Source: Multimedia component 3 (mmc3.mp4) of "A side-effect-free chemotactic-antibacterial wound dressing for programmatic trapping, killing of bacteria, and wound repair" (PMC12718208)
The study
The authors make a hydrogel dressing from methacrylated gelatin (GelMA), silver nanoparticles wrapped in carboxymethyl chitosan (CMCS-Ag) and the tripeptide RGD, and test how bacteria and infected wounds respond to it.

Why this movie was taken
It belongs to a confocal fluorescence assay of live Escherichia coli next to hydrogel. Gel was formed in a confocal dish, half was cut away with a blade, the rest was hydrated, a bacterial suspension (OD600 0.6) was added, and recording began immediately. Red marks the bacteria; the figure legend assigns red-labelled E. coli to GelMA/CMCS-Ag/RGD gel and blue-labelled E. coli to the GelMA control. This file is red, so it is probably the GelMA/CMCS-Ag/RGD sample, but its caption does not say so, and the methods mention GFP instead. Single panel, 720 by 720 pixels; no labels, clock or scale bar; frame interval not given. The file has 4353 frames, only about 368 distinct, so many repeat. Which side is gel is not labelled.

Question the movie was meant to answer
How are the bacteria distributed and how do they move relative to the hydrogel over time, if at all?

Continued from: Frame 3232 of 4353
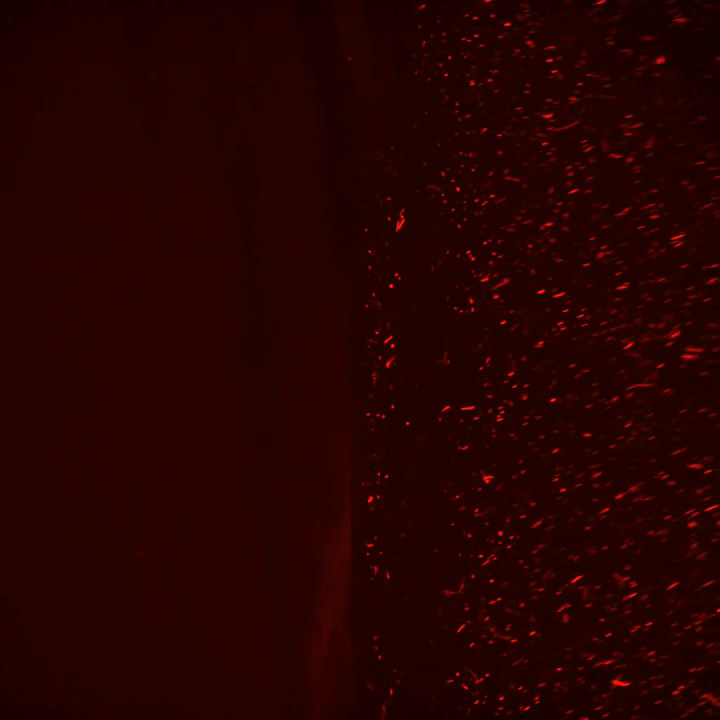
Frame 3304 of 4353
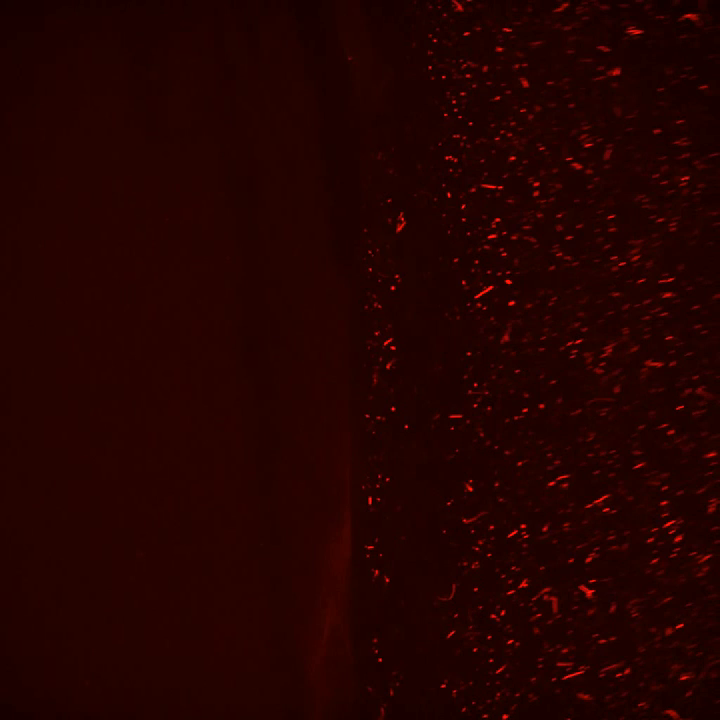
The E. coli that met near the inner margin now travel as one body, making real contact more likely than a chance overlap in depth. Their compact V stays together through the whole advance, stretches into a slanting cross-like shape and dims. Shear or tilting would reshape a joined pair this way, though two cells in equally slow fluid could still pass close by each other. The two rods next to them barely close their gap, and the inner one fades, so convergence does not always end in contact.

The braking gradient is intact. A bright body and a curved filament deep in the suspension cover about twice the V's gelward distance, and a hooked cell at the edge of the sparse strip hardly advances. The deep filament dims while a forked body and a curved one brighten on the way in, again suiting cells crossing the focal plane better than killing.

Beside the gel, the file and the V-shaped group near the upper border shift together along the edge by a fraction of a cell length, with no clear recruits. None visibly enters the gel.

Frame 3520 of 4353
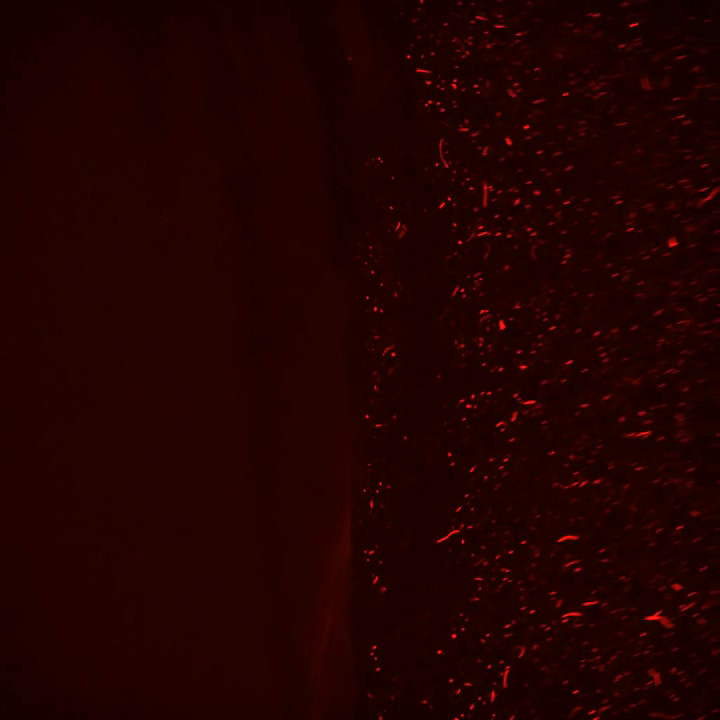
The current still brakes and turns on its way to the gel, and one E. coli filament now shows how slow the inner layer is. This wavy body creeps into the sparse strip at a nearly constant pace, holding its oblique posture while it sharpens. A rod deep in the suspension moves gelward about five times faster but along the edge only two to three times faster, so the gelward flow is weakening most. Other filaments near the inner margin lie almost parallel to the edge, as wall shear would favour.

The joined V fades after a short advance, leaving real contact untested. A multi-armed body already travels far from the gel, so such shapes need not form in the braking zone. An upright filament sharpens, then vanishes, again suiting passage through focus better than lysis.

The border file slips about one short cell length along the edge and loses some visible cells, from about 46 to 40. The V-shaped group near the upper border slips with it and separates into a sharp rod and a blurring crescent, so these are distinct cells at different depths rather than one tethered body. None visibly enters the gel.

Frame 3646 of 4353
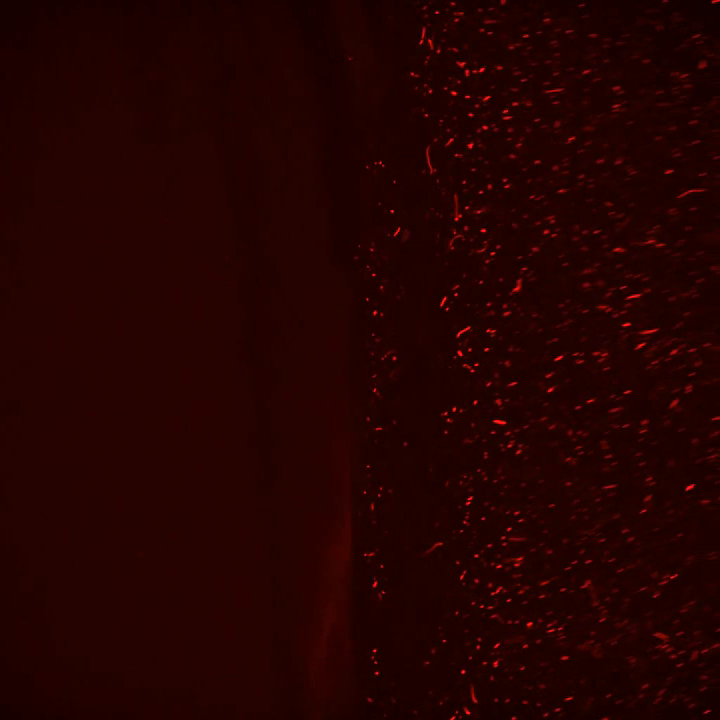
The border file looks less like *E. coli* glued to the gel and more like cells suspended in very slow fluid. Its cells keep their order but all the tracked ones slip the same way along the edge, with the innermost moving least and those slightly farther out roughly twice as far. The spot at the gel edge stays fixed, so field drift is not the cause. This graded slip fits wall shear and argues against firm retention, though a few innermost cells could still be loosely held.

Farther out, a filament in the suspension advances gelward almost four times as far as the wavy one in the sparse strip, but along the edge only about half again as far. The wavy filament keeps its oblique posture and fades progressively. The faster filament also dims, and an upright one sharpens before fading, so focus loss remains likelier than silver damage. None visibly enters the gel, and the file gains no clear recruits.

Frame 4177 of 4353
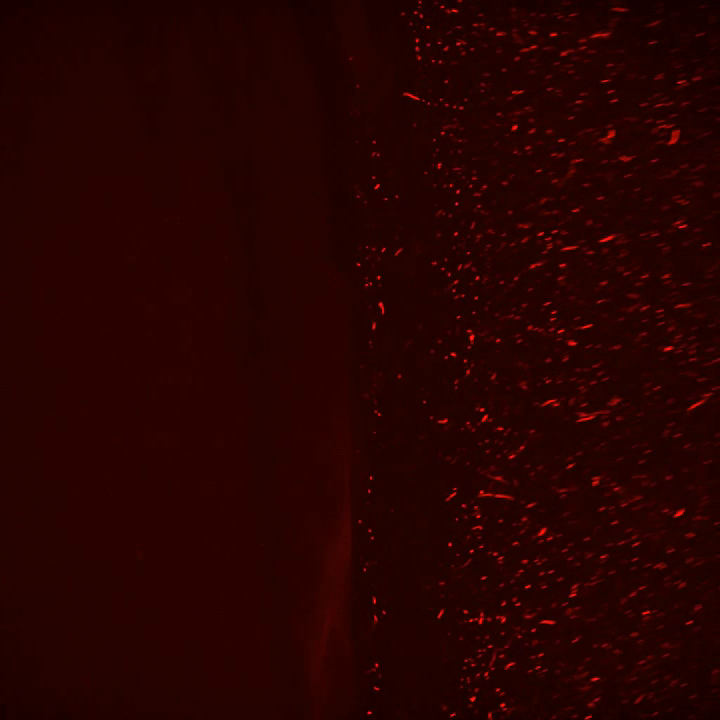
The *E. coli* beside the gel are now displaced far enough to argue against firm attachment. Just outside the upper file, a short oblique body slides steadily along the edge by about two body lengths, scarcely nearing the gel, while the spot at the gel edge stays fixed. It is the sharp rod left from the V-shaped group, so that group was not tethered. Other file cells slip the same way, by two to three short cell lengths. Along the middle of the border the file loses about half its visible cells, while a bent body sharpens into view higher up, so exchange with neighbouring planes probably outweighs capture.

The current still loses its gelward part near the wall. A long, branched-looking body deep in the suspension moves gelward four to five times faster than a filament at the inner margin, yet only slightly faster along the edge. The margin filament turns cross-like, then fades, probably through overlap and focus loss. Another creeps nearly end-on into the sparse strip, so wall alignment is not universal. None visibly enters the gel, and killing remains unshown.

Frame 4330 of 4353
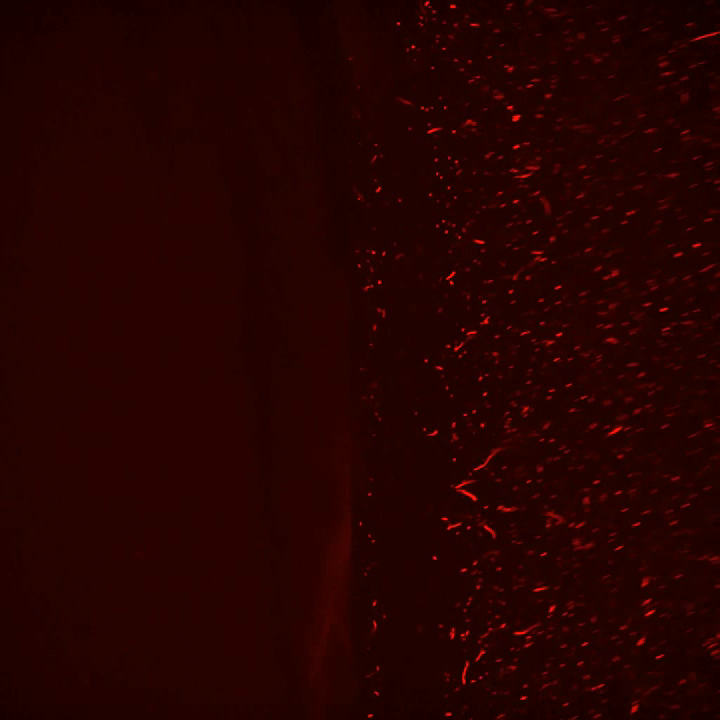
The flow still governs the *E. coli*, and near the end of the movie they keep arriving in the braking zone without building up on the gel. A bright rod deep in the suspension advances gelward steadily and about three times as far as a filament at the inner margin, but less than twice as far along the edge, so the gradient persists.

That filament sharpens from a faint streak, then shows a second arm, forming a V with its tip toward the gel. It may be folding in shear, though an overlapping cell coming into focus is equally plausible. A wavy filament behind it also sharpens and keeps pace, while a neighbour lying alongside fades away. Such opposite changes suit cells crossing the focal plane better than silver damage.

Beside the gel, the file slips slightly along the edge in the same order, and its bent upper body dims. A faint spot and a blurred body also lie against the upper border near the fixed spot and hardly move; they are too dim to tell stuck cells from cells out of focus. None visibly enters the gel, so attraction, capture and killing remain unshown.

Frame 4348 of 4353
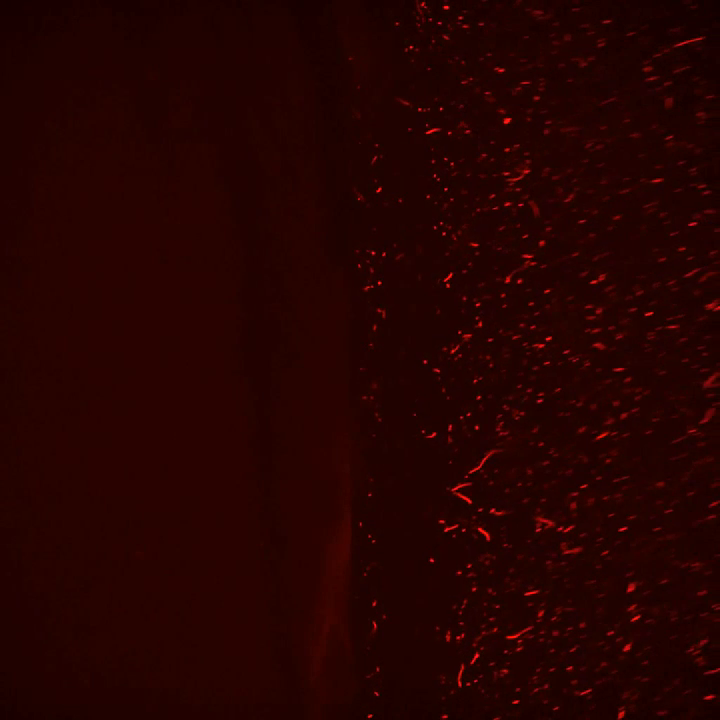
The same current carries the E. coli to the end of the movie, and in this short interval little else changes. A rod deep in the suspension advances gelward about three times as far as the V-shaped body at the inner margin, but less than twice as far along the edge. A hooked cell just inside the sparse strip barely approaches and slips mainly edgewise. A blurred body in the upper suspension still drifts gelward broadside, as passive cargo would.

The V keeps its angle while its fainter arm brightens slightly, so no further folding is evident and two overlapping cells remain possible. The wavy filament behind it keeps pace, and new blurred bodies enter from the far side.

The border file is nearly motionless with no clear recruits, and none visibly enters the gel. The movie therefore supports flow-driven delivery and near-wall slowing; attraction, adhesion and silver killing remain unshown, and motility could still be masked by flow.

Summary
The *E. coli* behave mainly as cargo in a current that carries them obliquely toward the presumed gel at a nearly constant pace throughout the movie. Its gelward part falls steadily toward the border and vanishes a short way before the visible edge, leaving only a slow slip along it. Frame numbers are the only times available. At frame 1 the dense suspension was separated from the gel by a sparsely populated strip. Frames 271–883 showed shared headings, broadside drift and slowing near the border, which fit passive transport better than directed swimming. Around frame 1207 a group of long, bent cells arrived; later filaments turned, bent or faded near the inner margin, probably through shear and movement out of focus. The visible cells just beside the gel rose from about 10 at the start to 30 near frame 1756 and a peak of about 57 near frame 2881, then fell to about 34 by the end, while the strip behind them emptied. Nearly all these border cells slipped the same way along the edge, which favours slow wall fluid over attachment. The suspension margin did not crowd further, and no cell visibly entered the gel.

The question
Partly answered. In this plane, most bacteria stay in the suspension, a smaller file develops beside the gel and later thins, and the gel interior stays free of visible cells (compare frames 1, 1207, 2881, 3304 and 4348). Bacteria drift gelward, slow near the border and slip along it (frames 424, 883, 3520, 3646). Of several thousand cells that could be followed in the suspension, none moved back upstream, although very fast swimmers could be missed. The gelward stream of visible cells falls by more than nine tenths between the far side and the strip, with too little sideways spreading to account for it, so most fluid and cells must leave in depth. Attraction by RGD or charge, repulsion and silver killing are not shown. The paper's other movie, with blue-labelled bacteria (the GelMA control in the figure legend), also shows cells carried gelward in a stream that brakes at the border, so this flow need not come from silver or RGD. There, a haze builds up in front of the gel instead of a nearly empty zone, but imaging settings, depth and time cannot be matched. Sample identity, elapsed time, depth and viability remain unknown.

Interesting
1. The border file and the suspension are separated by a nearly empty zone (frames 2764–4348). Cells that could be followed for long in the file usually appear dim, brighten and fade again there with almost no gelward movement; only about 4 in 100 came in from the strip by a clear distance. They also wander about twice as much as the fixed spot at the gel edge. The file is therefore probably supplied from another depth and held in slow fluid, with weak retention possible for a few. Test with z-stacks, inert beads, stopped flow and gel without RGD or silver.

2. Some *E. coli* are very long from frame 1, and more arrive from far away (frame 1207). Long, curved bodies are also present in the first frame of the other movie, so they probably come from the culture rather than from silver or this gel. They may be filaments that failed to divide, or chains. I am fairly sure they are long, not why. Test with membrane and DNA stains and the starting culture.

3. Long cells turn or change shape where the current slows (frames 1756, 2881, 3124). Shear aligns filamentous *E. coli* on surfaces in other work (PMC6274349), and here it may rotate and bend suspended ones, which could alter how they meet a dressing. Confidence is moderate, because tilt and overlap can mimic this, as two seemingly bent or V-shaped bodies at the border proved to be separate cells. Test with fast volumetric imaging, non-motile mutants and controlled flow.

